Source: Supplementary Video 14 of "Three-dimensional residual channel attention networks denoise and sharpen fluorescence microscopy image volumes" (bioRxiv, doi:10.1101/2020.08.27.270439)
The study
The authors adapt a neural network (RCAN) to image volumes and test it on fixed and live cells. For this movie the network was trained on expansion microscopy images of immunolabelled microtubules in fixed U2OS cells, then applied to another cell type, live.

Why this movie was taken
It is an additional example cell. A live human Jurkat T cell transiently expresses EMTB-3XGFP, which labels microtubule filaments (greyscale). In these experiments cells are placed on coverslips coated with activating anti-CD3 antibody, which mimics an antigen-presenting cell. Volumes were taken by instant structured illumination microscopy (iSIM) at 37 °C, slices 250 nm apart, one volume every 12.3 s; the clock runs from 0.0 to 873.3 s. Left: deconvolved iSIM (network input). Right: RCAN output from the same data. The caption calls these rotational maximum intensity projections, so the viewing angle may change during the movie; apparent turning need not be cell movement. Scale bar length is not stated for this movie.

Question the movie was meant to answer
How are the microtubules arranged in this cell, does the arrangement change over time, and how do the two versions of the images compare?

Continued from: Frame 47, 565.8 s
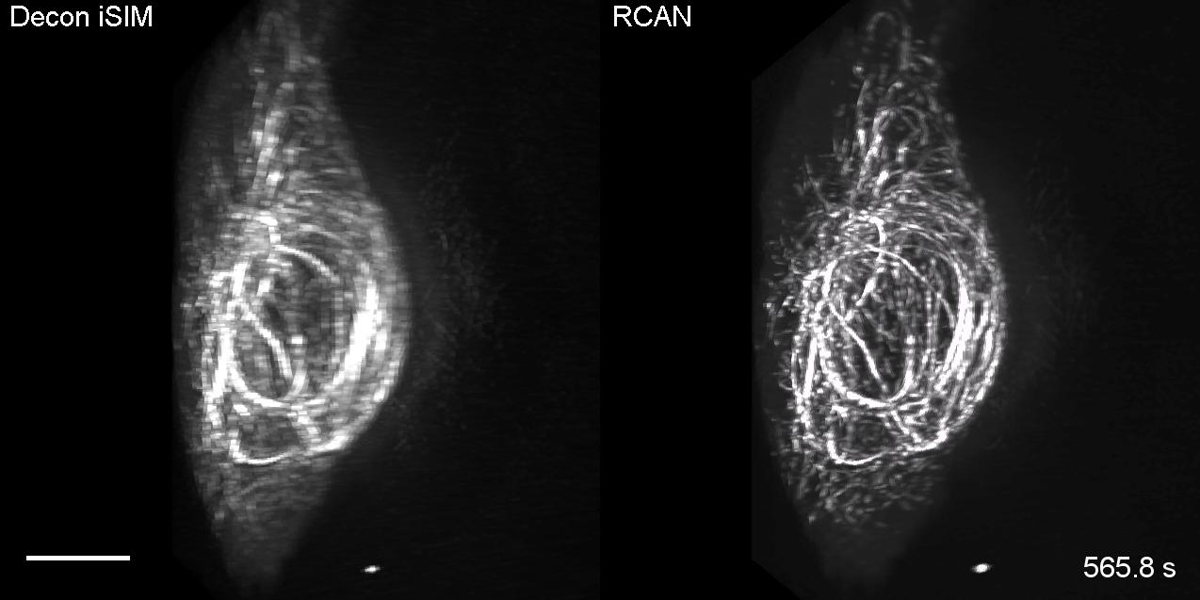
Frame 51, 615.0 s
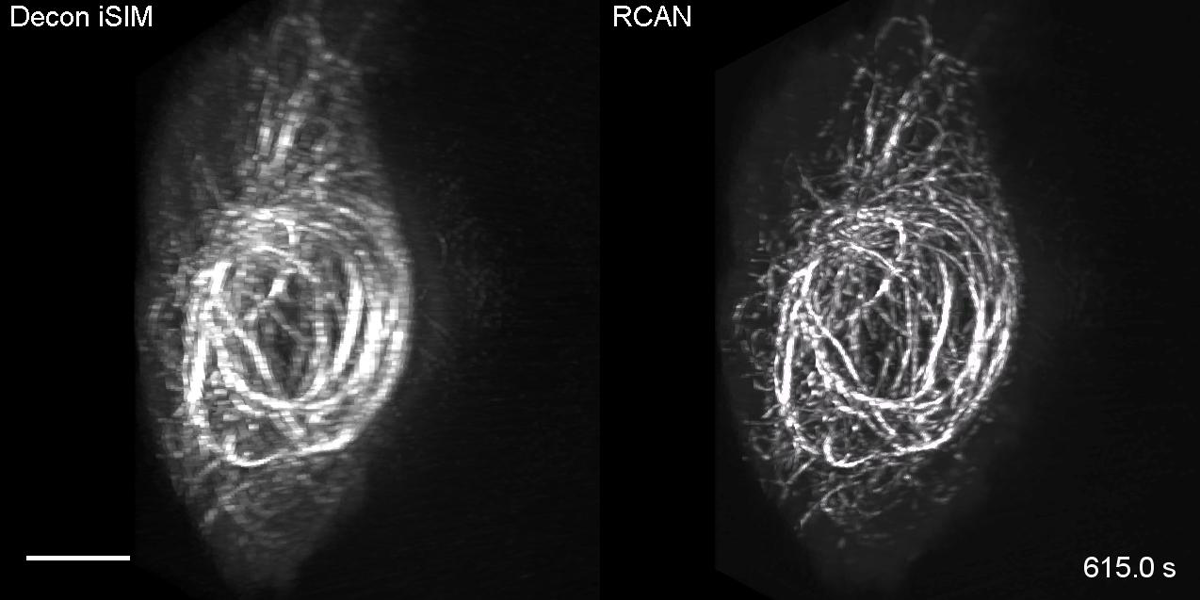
The T cell's cage opens into separate hoops as the view turns further beneath the presumed contact. The dome-side bundles that had converged part gradually into an inner and an outer set with a dark gap between them, so they were stacked at different depths rather than fused. The short, bent bundle at the crest drifts along the arc below it, making a junction there unlikely. The upright strand lines up with the hoop's flank, and the bright spot above it fades into that strand, so it was probably overlap rather than a centrosome.

At 590.4 s, on the three-time schedule, longer curved filaments appear in the lower lamella, an abrupt arrival that fits growth or bending between volumes better than the slow rotation. Not everything turns over: the thin diagonal filament across the probably nuclear interior persists and becomes clearer, and the thin straight filament on the cage's upper-left flank remains in nearly the same place. RCAN resolves the separated hoops more finely, but lamellar filaments remain beaded.

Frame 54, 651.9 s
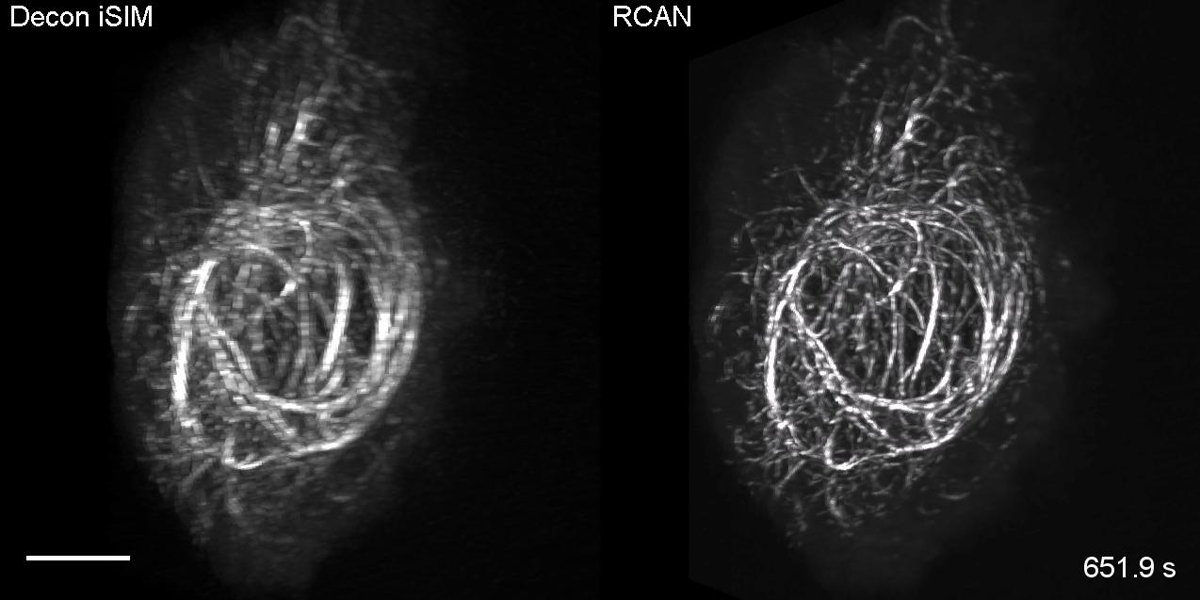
The T cell keeps its cage, now seen more openly from beneath the presumed contact, while its lamellar microtubules rearrange again. The inner right-flank bundle draws gradually away from the outer hoops, and several dimmer upright strands emerge beside it across the probably nuclear interior. This steady separation fits layers at different depths. The arc under the crest likewise closes on a short bright segment inside the ring until they nearly touch, so their contact need not be a real junction.

At 627.3 s, again on the three-time schedule, a bright hook replaces straighter filaments in the upper lamella, and the longer curved filaments of the lower lamella give way to shorter pieces. Buckling and shortening could produce this. Bundles on both flanks look dimmer at the same step, in both versions, and signal throughout the view falls with them; brightness jumps up or down at most volume changes, so this gives no sign that any bundle loosened. The thin diagonal filament fades but remains detectable. RCAN separates the hoops well, but still breaks up lamellar filaments.

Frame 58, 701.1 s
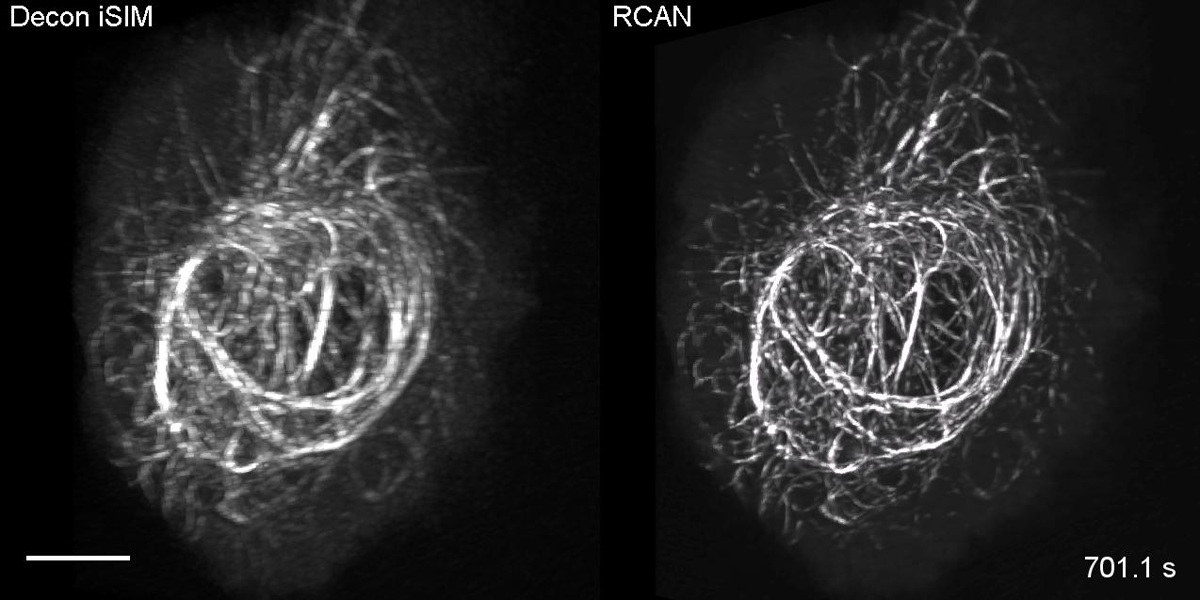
The T cell keeps its perinuclear cage while the view opens further onto the presumed contact. The arc under the crest meets the short bright segment, then drifts past it; that segment closes instead on the inner right-flank bundle. This supports my earlier caution that their contact was overlap, and the segment's new alignment with the bundle may be overlap too. The two strands of the lower-left diagonal also merge gradually, as layered cage walls would.

The lamellar network changes in two steps, at 664.2 and 701.1 s, keeping the three-time hold. The upper hook gives way first to a long diagonal bundle with curving tips, then to more splayed filaments with bent ends. Curled filaments are clearer around the flanks, including a faint near-circular one outside the lower-right cage. Growth plus buckling against inward actin flow would explain these bends, although less foreshortening also reveals them. RCAN sharpens the inner strands but renders that faint circle only as fragments.

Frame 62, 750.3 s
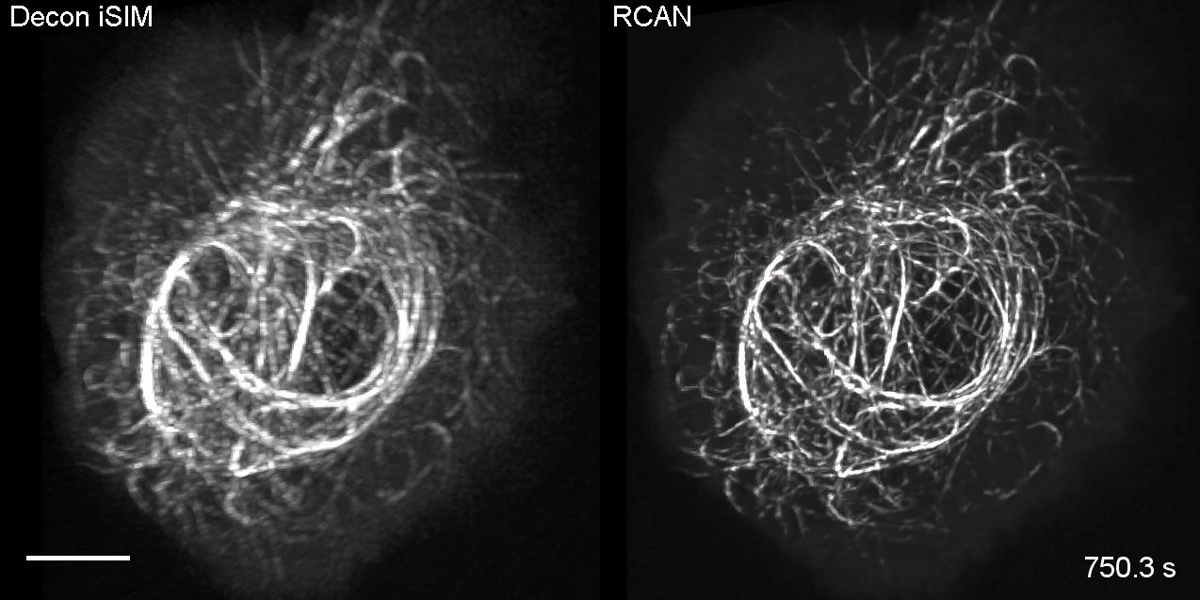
The T cell's cage opens further beneath the presumed contact while its peripheral microtubules make another step. The short bright segment closes on the steep inner bundle, lies over it by 725.7 s, then emerges on its other side. That continuous crossing supports overlap at different depths rather than a junction. The lower-left diagonal, whose strands had merged, parts again into a short, straight strand and the longer curved hoop, as layered cage walls would.

At 738.0 s, on the three-time schedule, the near-circular filament outside the lower-right cage is replaced by a wider, open arc. If it is the same microtubule, it may have grown or partly relaxed its bend; a different filament is equally possible. The upper-lamella bundle changes to forked, hooked filaments, and the small loop on the lower-margin bundle becomes a sharp corner, while the hoops keep their form. Buckling and growth fit these changes. RCAN separates the diagonal's strands cleanly but renders the new arc as broken pieces.

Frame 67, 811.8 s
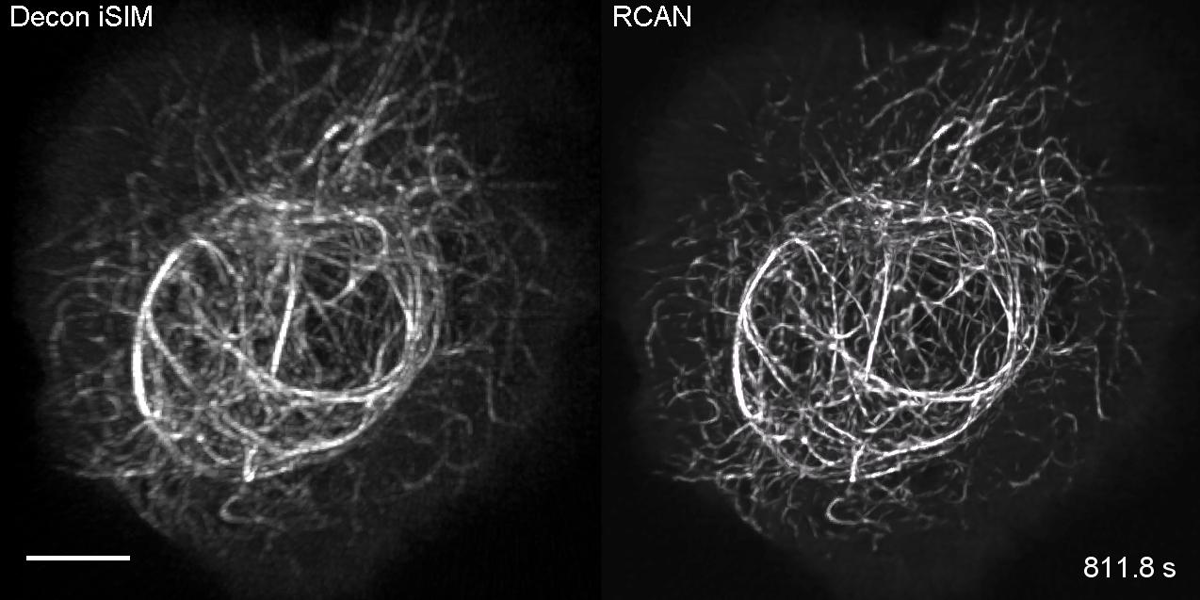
The T cell keeps its perinuclear cage as the view opens to nearly face-on, while its free filaments change in two more steps. The short bright segment moves steadily away from the steep inner bundle, confirming their crossing was overlap, yet stays in line with the hook of the crest arc, so those two may be connected. A small U-shaped strand drifts onto the long curved hoop, an upright filament crosses the same place, and by 811.8 s several filaments meet there in a star. This resembles the opening view's candidate centrosome, but its gradual assembly favours overlap.

The steps fall at 774.9 and 811.8 s, keeping the three-time hold. At the first, the open arc outside the lower-right cage fragments, and a faint, beaded filament bends down outside the right flank. At the second, the lower-margin bundle's sharp corner becomes a short upright spur, a hairpin tops the upper-lamella bundle, and the filament outside the right flank becomes bright and continuous. Buckling, growth, shortening or bundling could explain these changes. RCAN clarifies the star's separate strands but still breaks lamellar filaments.

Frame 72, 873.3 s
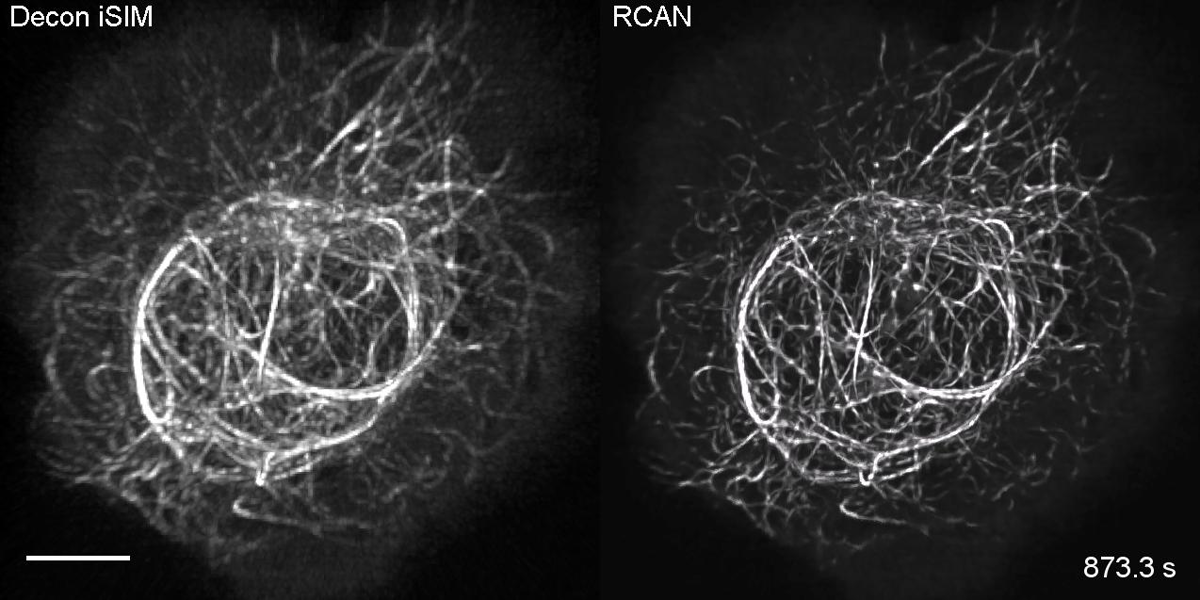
The T cell ends with its microtubule cage intact and its lamellar filaments still remodelling. The view has turned about half a circle, so the cell is now seen from the contact side, as nearly a mirror image of the opening layout. Lamella and contact-level bundles also look larger because they now lie nearer the viewer, so their enlargement is not spreading. Read as a mirror image, the thick flank bundle, long inner hoop, steep bundle and small U-shaped strand all return, showing that the cage kept its main bundles.

The star loosens: the upright filament slides off one side while the steep bundle drifts across the U-shaped strand from the other, so part of the star was overlap. The U-shaped strand still lies near the hoop's inner end, where the opening convergence would fall in mirror image. This gives no sign of large centrosome travel, though without a marker that remains unproven.

At 848.7 s, the filament bent down outside the right flank fades to fragments and the lower-margin hook lengthens into a hairpin. At 873.3 s, the upper-lamella hairpin gives way to a straight bundle, and the lower hairpin opens. Growth and relaxed or renewed buckling could contribute. The last volume comes after only 24.6 s on the clock, so the clock spacing of the volumes is not strictly even.

Overall, a stable cage coexists with a changing lamellar network. RCAN separates crowded cage strands better, while the input preserves dim lamellar continuity better.

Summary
The T cell, already spread at 0.0 s, divides its microtubules between a dome-shaped cage, probably around the nucleus, and a shallow lamellar network along the presumed contact. The turning view reveals this: the cage is a ring seen from the dome side at 0.0 s, a basket at 270.6 s, a dome of hoops on a flat base at 442.8–479.7 s, and a ring seen from the contact side at 873.3 s. The view turns about half a circle, so the final layout is nearly the opening one mirrored, and the contact layer is enlarged because it ends nearer the viewer.

The movie shows 25 distinct volumes, changing about every 36.9 s on its clock while the view turns smoothly. At most changes the lamellar pattern is largely replaced (local similarity about 0.5–0.6, against over 0.9 while a volume is held), whereas the cage differs little more than turning alone explains (about 0.7–0.85, against 0.75–0.9). The steps at 479.7 and 516.6 s are smaller: a long arc arching above the contact survives them. Lamellar filaments are near-parallel at 258.3–270.6 s, looped at 295.2 s, hooked at 627.3–651.9 s, and long and widely distributed at 873.3 s. Growth, shortening and buckling by unlabelled actin flow are probable causes. If the 25 volumes were consecutive at the stated 12.3 s interval, they would span about 295 s, not 873 s, so rates are uncertain up to threefold.

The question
Partly answered. The arrangement is clear: a cage of curved bundles plus a sparser lamellar array (0.0, 479.7 and 873.3 s). It changes over time, mainly in the lamella: the mirrored first and last views share the thick flank bundle, inner hoop, steep bundle and crest arc. The abrupt changes between volumes separate remodelling from the smooth turning, but individual ends cannot be followed.

RCAN gives finer, better separated strands, especially near edge-on (479.7 s), where the input is blurred and blocky. It also breaks or beads dim lamellar filaments that the input shows more continuously (0.0, 651.9 s). Without an independent reference, accuracy cannot be judged. Centrosome position is unresolved.

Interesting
1. Upper-lamella microtubules stop roughly two-thirds of the way from cage to cell edge at 0.0 s, but a bundle runs to the edge of the view at 873.3 s. Much of the apparent enlargement is perspective, since the cell outline grows by at least a fifth in width too, and the seemingly thinner ring can be partly explained by its dome side lying farther away. Only the reach relative to the cell edge suggests real growth. Confidence is low, because display brightness also changes. Test: fixed-angle imaging with an EB3 plus-end marker and an actin label, and measure filament reach and polymer by region.

2. The main cage bundles keep their shapes for the whole movie, while nearby lamellar filaments are replaced between volumes. They may be crosslinked or stabilised, perhaps partly by EMTB itself, or simply shielded from actin flow. Confidence is high for persistence, low for cause. Test: stain acetylated tubulin, apply low-dose nocodazole, and compare low EMTB expression with SiR-tubulin.

3. Several filaments, including a small U-shaped strand, meet near the inner hoop's end in both opening and final views, and some of them drift together over roughly 40° of turning at the start. This could be a persistent organising site, perhaps the centrosome. Confidence is low: opposite projections along one axis repeat the same overlaps, and other filaments visibly slid off the site. Test: co-label pericentrin or centrin, trace filaments in the raw volumes, and follow regrowth after nocodazole washout.

